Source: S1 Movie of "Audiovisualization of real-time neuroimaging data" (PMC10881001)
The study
The authors turn brain imaging recordings into colour-coded movies with matching soundtracks, so that patterns over space and time can be seen and heard. One example compares the same mouse awake and under ketamine/xylazine.

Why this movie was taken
It is the awake recording of that pair (labelled "Control"). A head-fixed Thy1-GCaMP6f mouse on a freely moving wheel is imaged by wide-field optical mapping through thinned skull over the dorsal cortex. GCaMP6f in excitatory neurons reports calcium, brighter with more neural activity; signals are corrected for blood absorption. Front of the brain is at the top. Left (Raw): GCaMP activity. Middle (Model): linear reconstruction from 18 time courses and their spatial maps. Right (Color): the same model, each component given a fixed colour from red (front) to blue (back), so hue means position and brightness means activity. Values below the resting baseline are black in the colour movie. The soundtrack gives each component a pitch, rising from back to front. Printed clock 0.0 to 60.1 s; scale bar 2 mm.

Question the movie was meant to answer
How is neural activity distributed over the dorsal cortex of an awake mouse, and how does it change over time?

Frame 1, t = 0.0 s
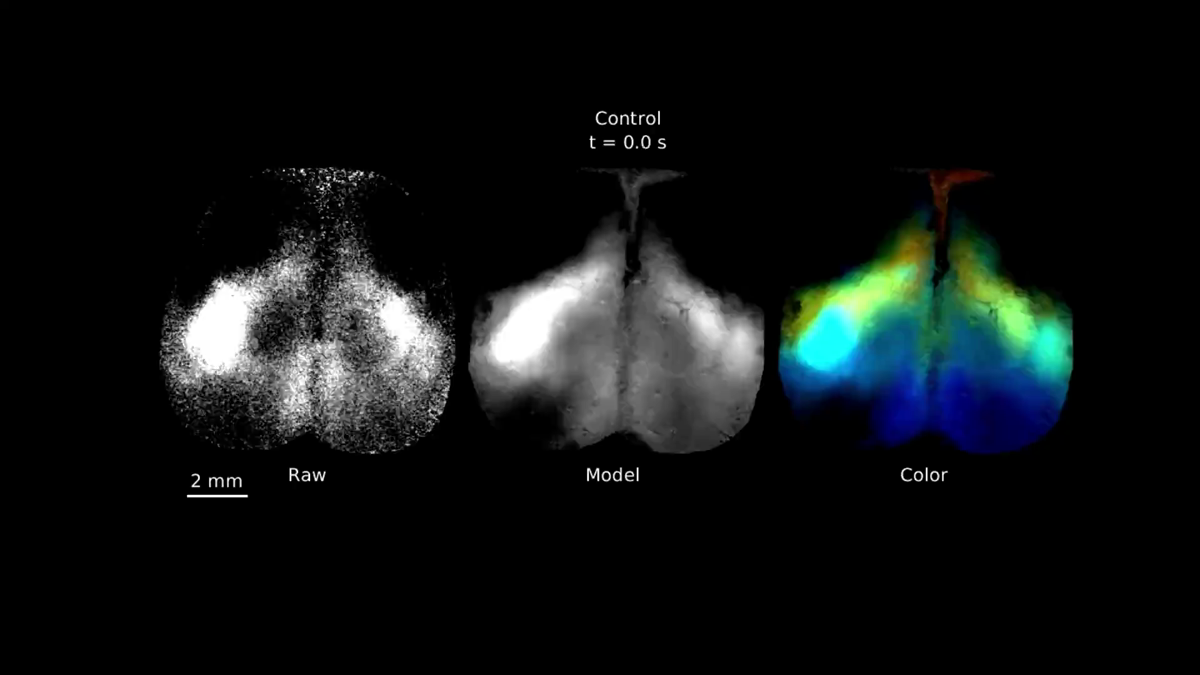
The dorsal cortex of both hemispheres is laid out here from frontal motor areas through somatosensory to retrosplenial and visual areas at the back. Its excitatory neurons, linked by long-range and callosal axons and driven by thalamic input, fire in groups. Spiking lets calcium in, and GCaMP6f turns this into fluorescence, so each spot sums many cells and their processes over a fraction of a second. With the mouse awake and free to run, sensation, movement and arousal should keep reshaping this pattern, and the movie asks which areas become active together, and when.

At the first moment, activity is already concentrated in a lateral parietal patch in each hemisphere, about 3 mm from the midline, probably whisker and neighbouring face somatosensory cortex. The pairing fits shared bilateral drive or callosal coupling, but one side's patch is larger and stronger, so the hemispheres are not equally engaged. Weaker activity reaches forward and medially toward motor cortex and along the posterior midline, probably retrosplenial cortex, while medial parietal cortex is dimmer and anterolateral frontal cortex is dark, at or below baseline. Whisking or locomotion could produce this, but behaviour is not shown, and one frame cannot tell whether activity is rising or falling.

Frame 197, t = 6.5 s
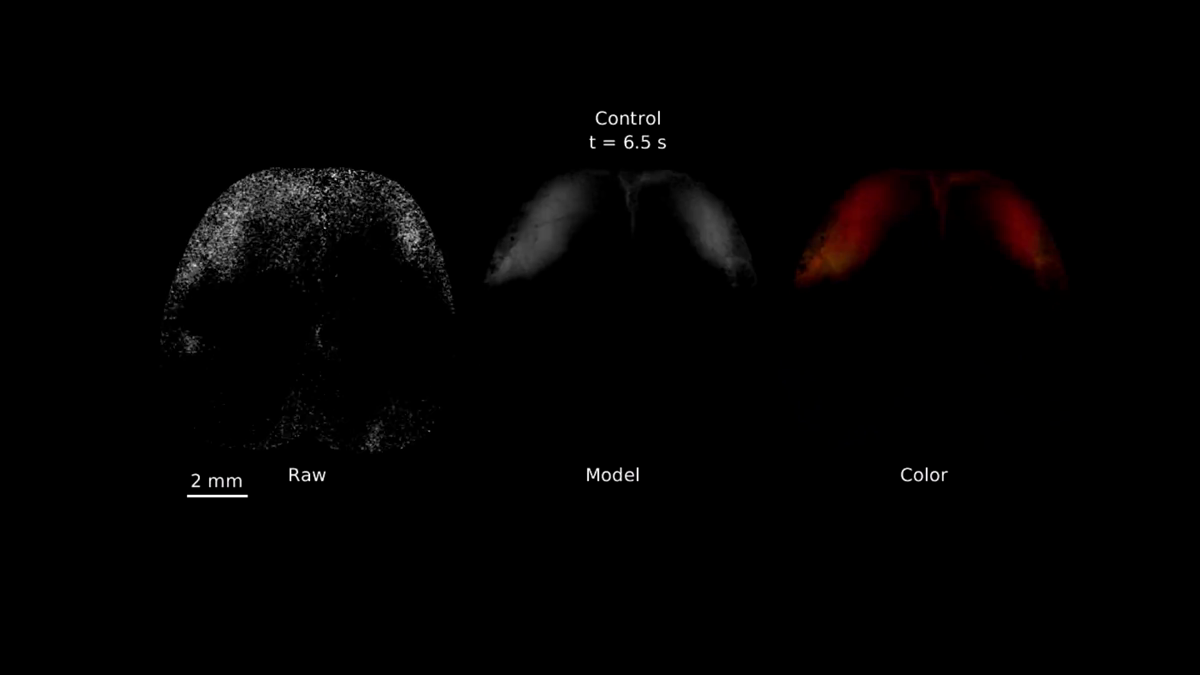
Cortical activity has switched from back to front, after several seconds of rapid alternation. The opening parietal activity grew until about 0.1 s and had collapsed by 0.4 s. Weak bilateral frontal activity appeared at 0.8–0.9 s, and by 1.1 s only compact lateral patches, probably barrel cortex, remained. These fired again on both sides at 1.3 s with medial frontal spots, probably whisker motor cortex. From about 2.7 to 3.7 s most somatosensory and motor cortex was active together. By 4.4–4.7 s activity was again confined to the lateral patches, now stronger in the opposite hemisphere, so the early imbalance was not a fixed difference between sides.

After a near-silent moment at 5.7 s, lateral somatosensory and medial motor cortex fired on both sides at 6.0 s. That activity faded as anterolateral frontal cortex rose from 6.3 s, leaving it weakly active by 6.5 s with nearly all posterior cortex below baseline.

GCaMP6f decays within tenths of a second, so these drops probably reflect real falls in population firing, though below baseline does not mean silent. Brief movements or rises in arousal could drive the broad episodes, and coupled orofacial motor areas the frontal one. Without behaviour, spontaneous network fluctuations fit equally well.

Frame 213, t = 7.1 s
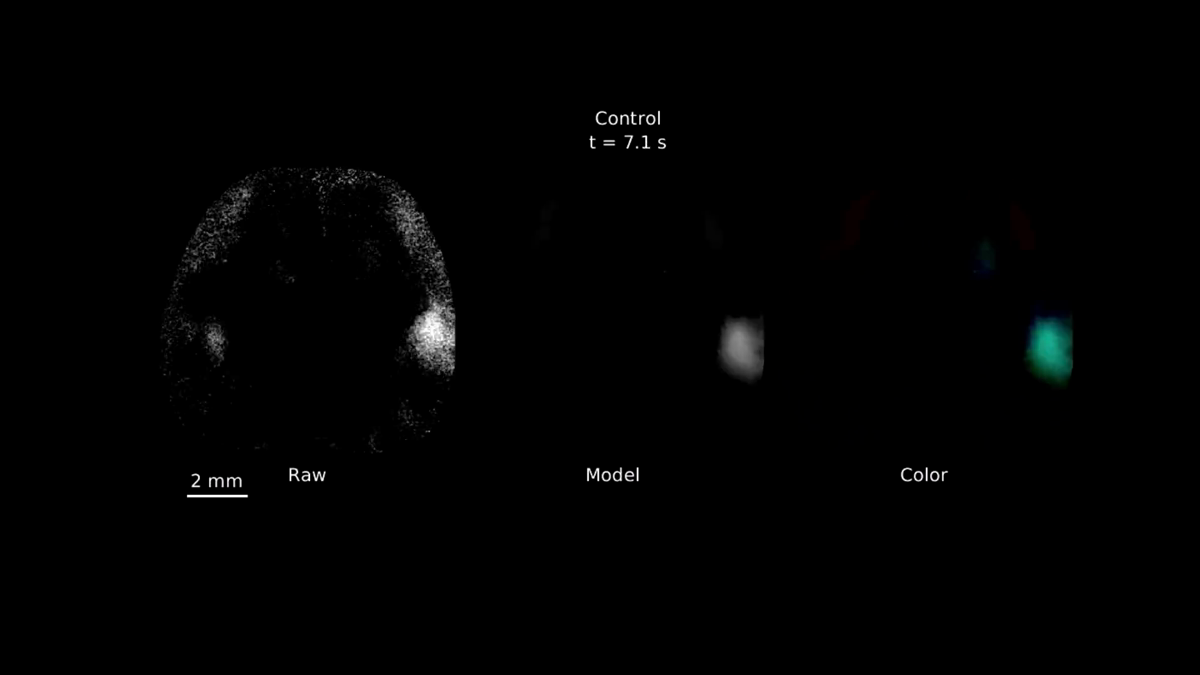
Nearly the whole dorsal cortex fell below baseline together, and then one hemisphere's lateral parietal cortex fired abruptly. Frontal activity faded by 6.7 s and was almost gone by 7.0 s, so excitatory firing probably dropped across areas, as in a shared low-activity state. Within about 0.1 s of this lull a compact patch nearly 4 mm from the midline, probably barrel cortex, became strongly active, while its counterpart responded only weakly. Its extent is cut off by the field edge.

So fast and one-sided an onset fits thalamic input from the opposite whiskers, from contact or self-generated whisking, with the weak partner driven through the callosum or by its own whiskers. A spontaneous local burst remains possible. The reconstruction shows a very faint spot in probable whisker motor cortex, about 3.5 mm anteromedial, but GCaMP there is barely above baseline. It mainly reflects the barrel component, whose spatial map includes both places, and is not evidence that motor cortex fired now. Barrel neurons are known to project strongly to whisker motor cortex on the same side (PMC5938399). Anterolateral frontal cortex also recovers weakly on both sides.

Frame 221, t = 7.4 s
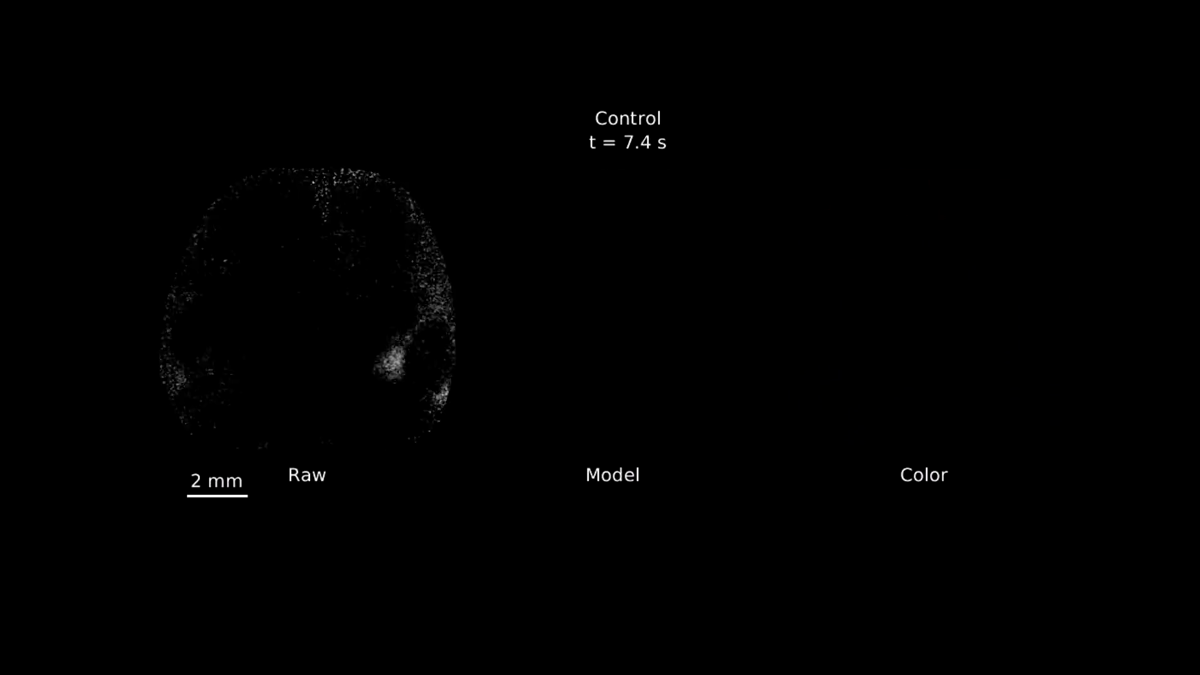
The one-sided parietal burst was followed within about 0.1 s by a bilateral rise from anterolateral frontal into lateral face somatosensory cortex, and by 7.4 s nearly everything had collapsed. Barrel-to-motor projections could have contributed, but frontal activity was already recovering on both sides, so shared motor or arousal drive, perhaps a brief orofacial movement, fits as well. The fall is about as fast as GCaMP6f decays, so firing probably stopped abruptly.

The original burst site is now darker than the cortex around it, suggesting local inhibition or adaptation after strong firing, though an undershoot from signal processing is possible. A compact patch about 1.5 mm posteromedial to it, already emerging at 7.2 s, outlasts it, and a smaller one glows at the posterolateral edge. These may be posterior barrel or neighbouring association cortex, reached by spread or engaged separately. The model shows neither patch, so its 18 components miss some local activity.

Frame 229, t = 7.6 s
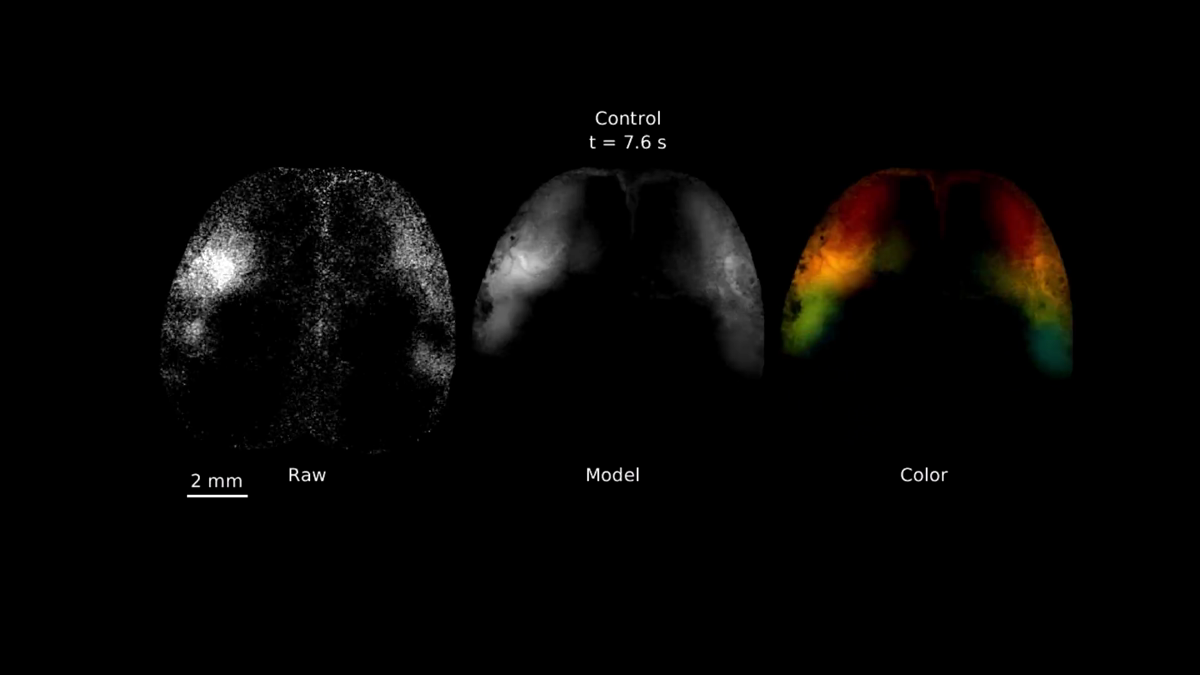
The cortex leaves its brief lull with a new burst in the opposite hemisphere and farther forward. Up to 7.5 s the posteromedial patch faded and almost everything stayed low. Within about 0.1 s a focus some 3 mm from the midline then became strongly active, probably in mouth or forelimb somatosensory cortex. A smaller focus behind it may be lateral barrel or secondary somatosensory cortex.

Frontal and lateral cortex rise on both sides, as expected from shared motor or arousal drive, while the strong one-sided focus suggests added thalamic input from the opposite face or paw. The matching region across the midline was already weakly active at 7.5 s, so callosal drive may also contribute, though a spontaneous burst is not excluded.

Medial parietal cortex stays below baseline, so this is not a global activation. Midline cortex, including probable retrosplenial areas, recovers weakly. The earlier burst site remains darker than its neighbours, consistent with lingering inhibition or adaptation.

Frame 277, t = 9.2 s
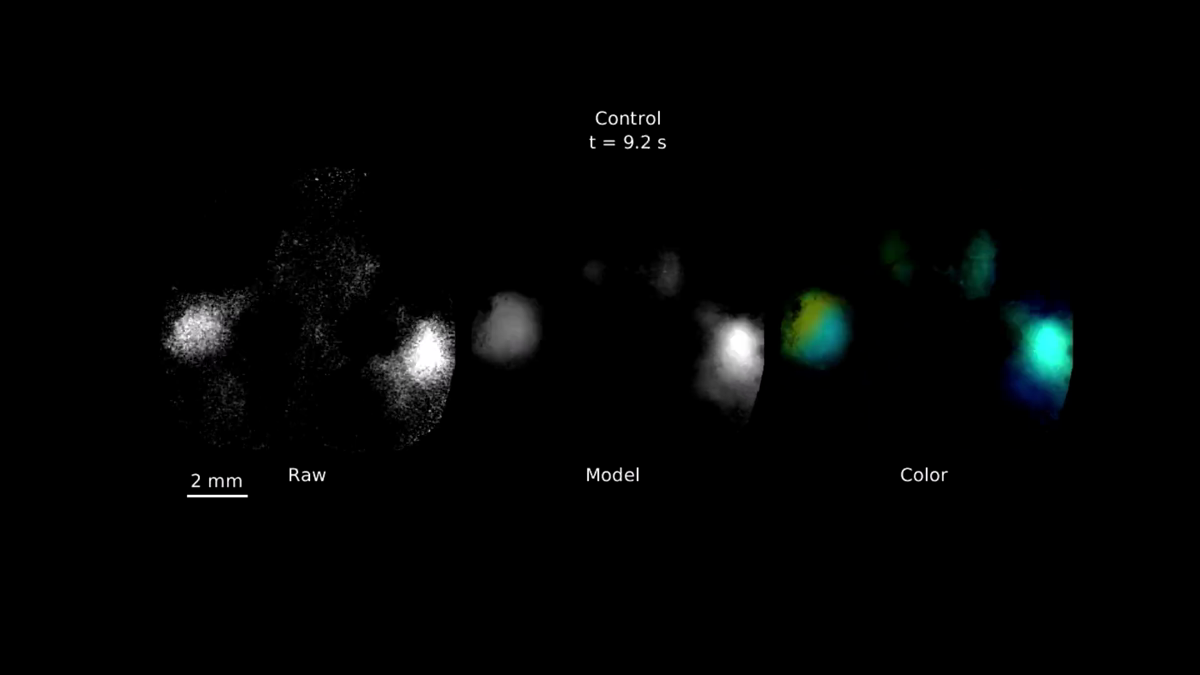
Cortical activity passes from a sustained anterolateral frontal state to brief whisker sensorimotor bursts. The focus at 7.6 s gave way to a bilateral frontal band that stayed active to about 8.4 s, perhaps reflecting orofacial motor drive or a spontaneous frontal fluctuation. Barrel cortex fired on both sides at 8.0 s while this band was still active, and lateral parietal cortex outlasted it after it fell below baseline by 8.6 s, so the two systems overlapped before the switch.

From 8.8 to 9.0 s barrel cortex burst in one hemisphere, together with medial frontal cortex about 1.3 mm from the midline, probably whisker motor cortex. Both sides of motor cortex were active, more strongly on the burst side. By 9.2 s that barrel burst has weakened, motor activity has nearly gone, and the opposite barrel cortex has become the stronger. The side bias in motor cortex is plain in the GCaMP signal itself and supports sensory–motor coupling.

Successive whisker input to the two sides, or callosal spread, could explain the alternation, though spontaneous bursts remain possible. The site of the 7.1 s burst was already strongly active again at 8.0 s, so any depression there lasted less than about a second.

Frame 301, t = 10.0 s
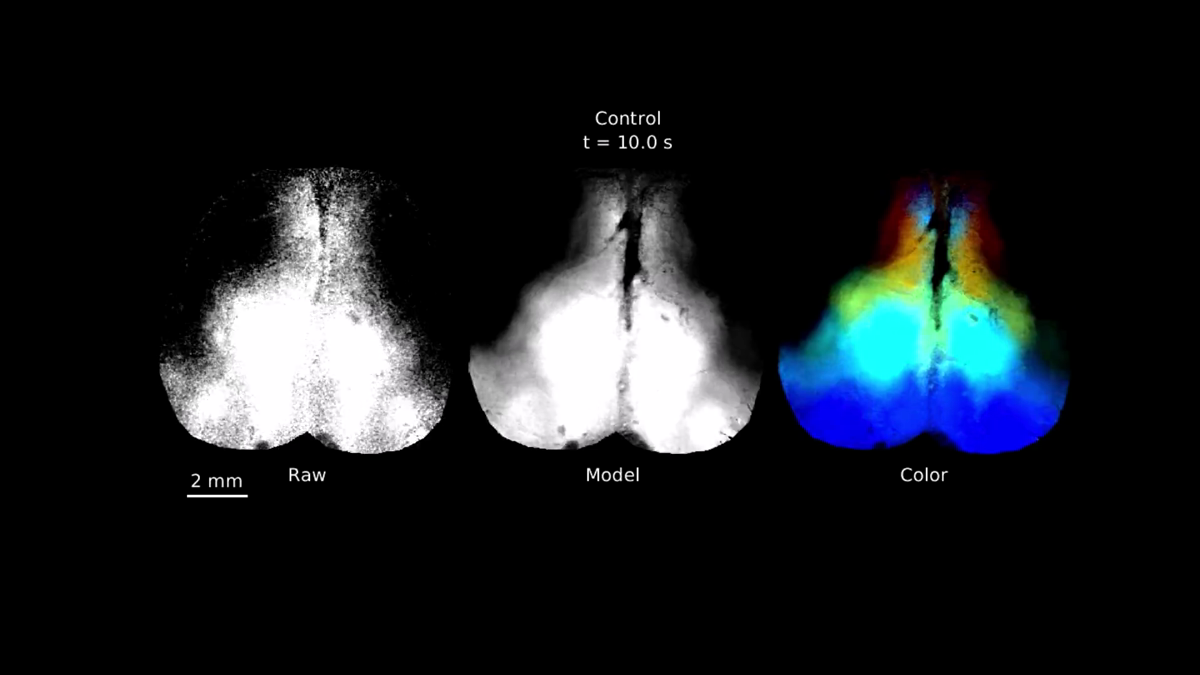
The cortex passes through two activations separated by a lull, the second far more posterior and medial. By 9.4 s the barrel bursts had given way to bilateral activity across lateral somatosensory and motor cortex, strongest in the hemisphere that was weaker at 9.2 s, while round medial parietal patches stayed dim. This faded by 9.6 s. At 9.8 s the opposite barrel cortex remained active with a spot of probable whisker motor cortex on the same side, again supporting their coupling.

Within about 0.3 s medial parietal cortex, probably hindlimb and trunk somatosensory, went from lowest to most active on both sides, joined by retrosplenial and visual areas. Anterolateral frontal cortex stayed dark, so the activation is broad but selective. In other awake mice on a wheel, running recruits hindpaw cortex, and visual cortex at onset, with little net frontal change, while small startles or twitches briefly activate broader sensory areas (PMC10592480). The onset of running or a postural shift is therefore the likelier cause, through body feedback and an arousal surge. A spontaneous posterior network event is not excluded, and brain motion could contribute, since behaviour is not shown.

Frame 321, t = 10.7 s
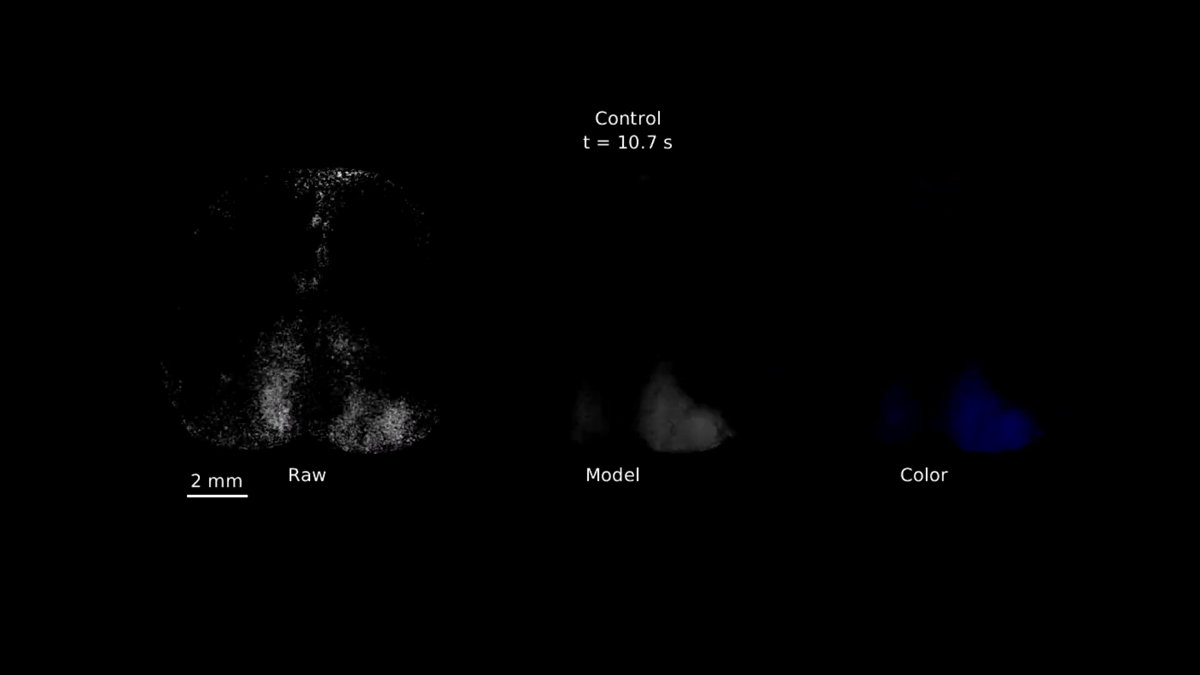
The broad posterior activation winds down unevenly, leaving only weak activity in visual, medial parietal and neighbouring cortex. Lateral somatosensory and most frontal areas drop out by about 10.2–10.3 s. Medial parietal cortex stays strongly active on both sides until 10.4 s and then fades to a weak remnant by 10.7 s. A small frontal spot outlasts the motor cortex around it, but it lies only about 0.2 mm from the midline, on the large vein, so it is more likely vascular or motion signal than motor firing.

The last activity is mismatched between sides. One hemisphere's lateral visual cortex stays clearly active, while its counterpart falls lower than medial parietal cortex, where a strip about 1 mm from the midline, probably medial visual or association cortex, persists. Medial parietal cortex was the more active at 10.3 s yet falls below the lasting visual focus, so this is not just a stronger signal taking longer to decay. Firing probably tapered area by area as body-related input or arousal drive waned, with the one visual area sustained by visual input or local recurrent excitation. Midline retrosplenial cortex dims before the strips beside it. This graded, area-specific fall makes brain motion a less likely cause.

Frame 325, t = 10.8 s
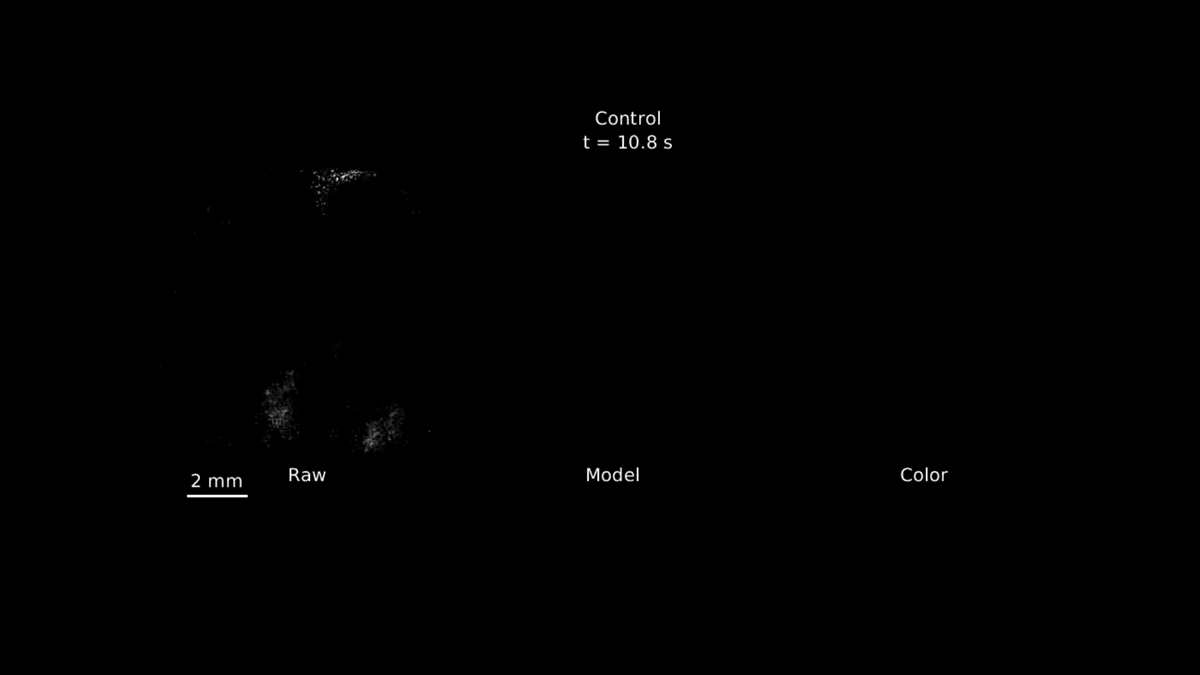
The posterior activation is nearly over, and the dorsal cortex returns to a shared low-activity state. Within about 0.1 s, most remaining visual and association cortex falls below baseline, leaving two weak, mismatched patches. One is the medial strip about 1 mm from the midline, and the other, in the opposite hemisphere, is visual cortex about 2.3 mm out.

The lateral visual focus that was clearly stronger than its counterpart fades more than tissue at its posteromedial edge, and that hemisphere's medial strip disappears while its partner persists. Visual areas therefore shut down unevenly, probably through local differences in inhibition or input, although noise matters more this close to baseline. The patches may hold calcium still being cleared rather than new firing, since GCaMP6f decays on this timescale.

The model is almost black, so its components miss this residue. A thin signal at the frontal edge and midline does not fall with the cortex. It keeps a fixed place over the surface veins, so it is more likely residual blood signal or motion than returning motor activity.

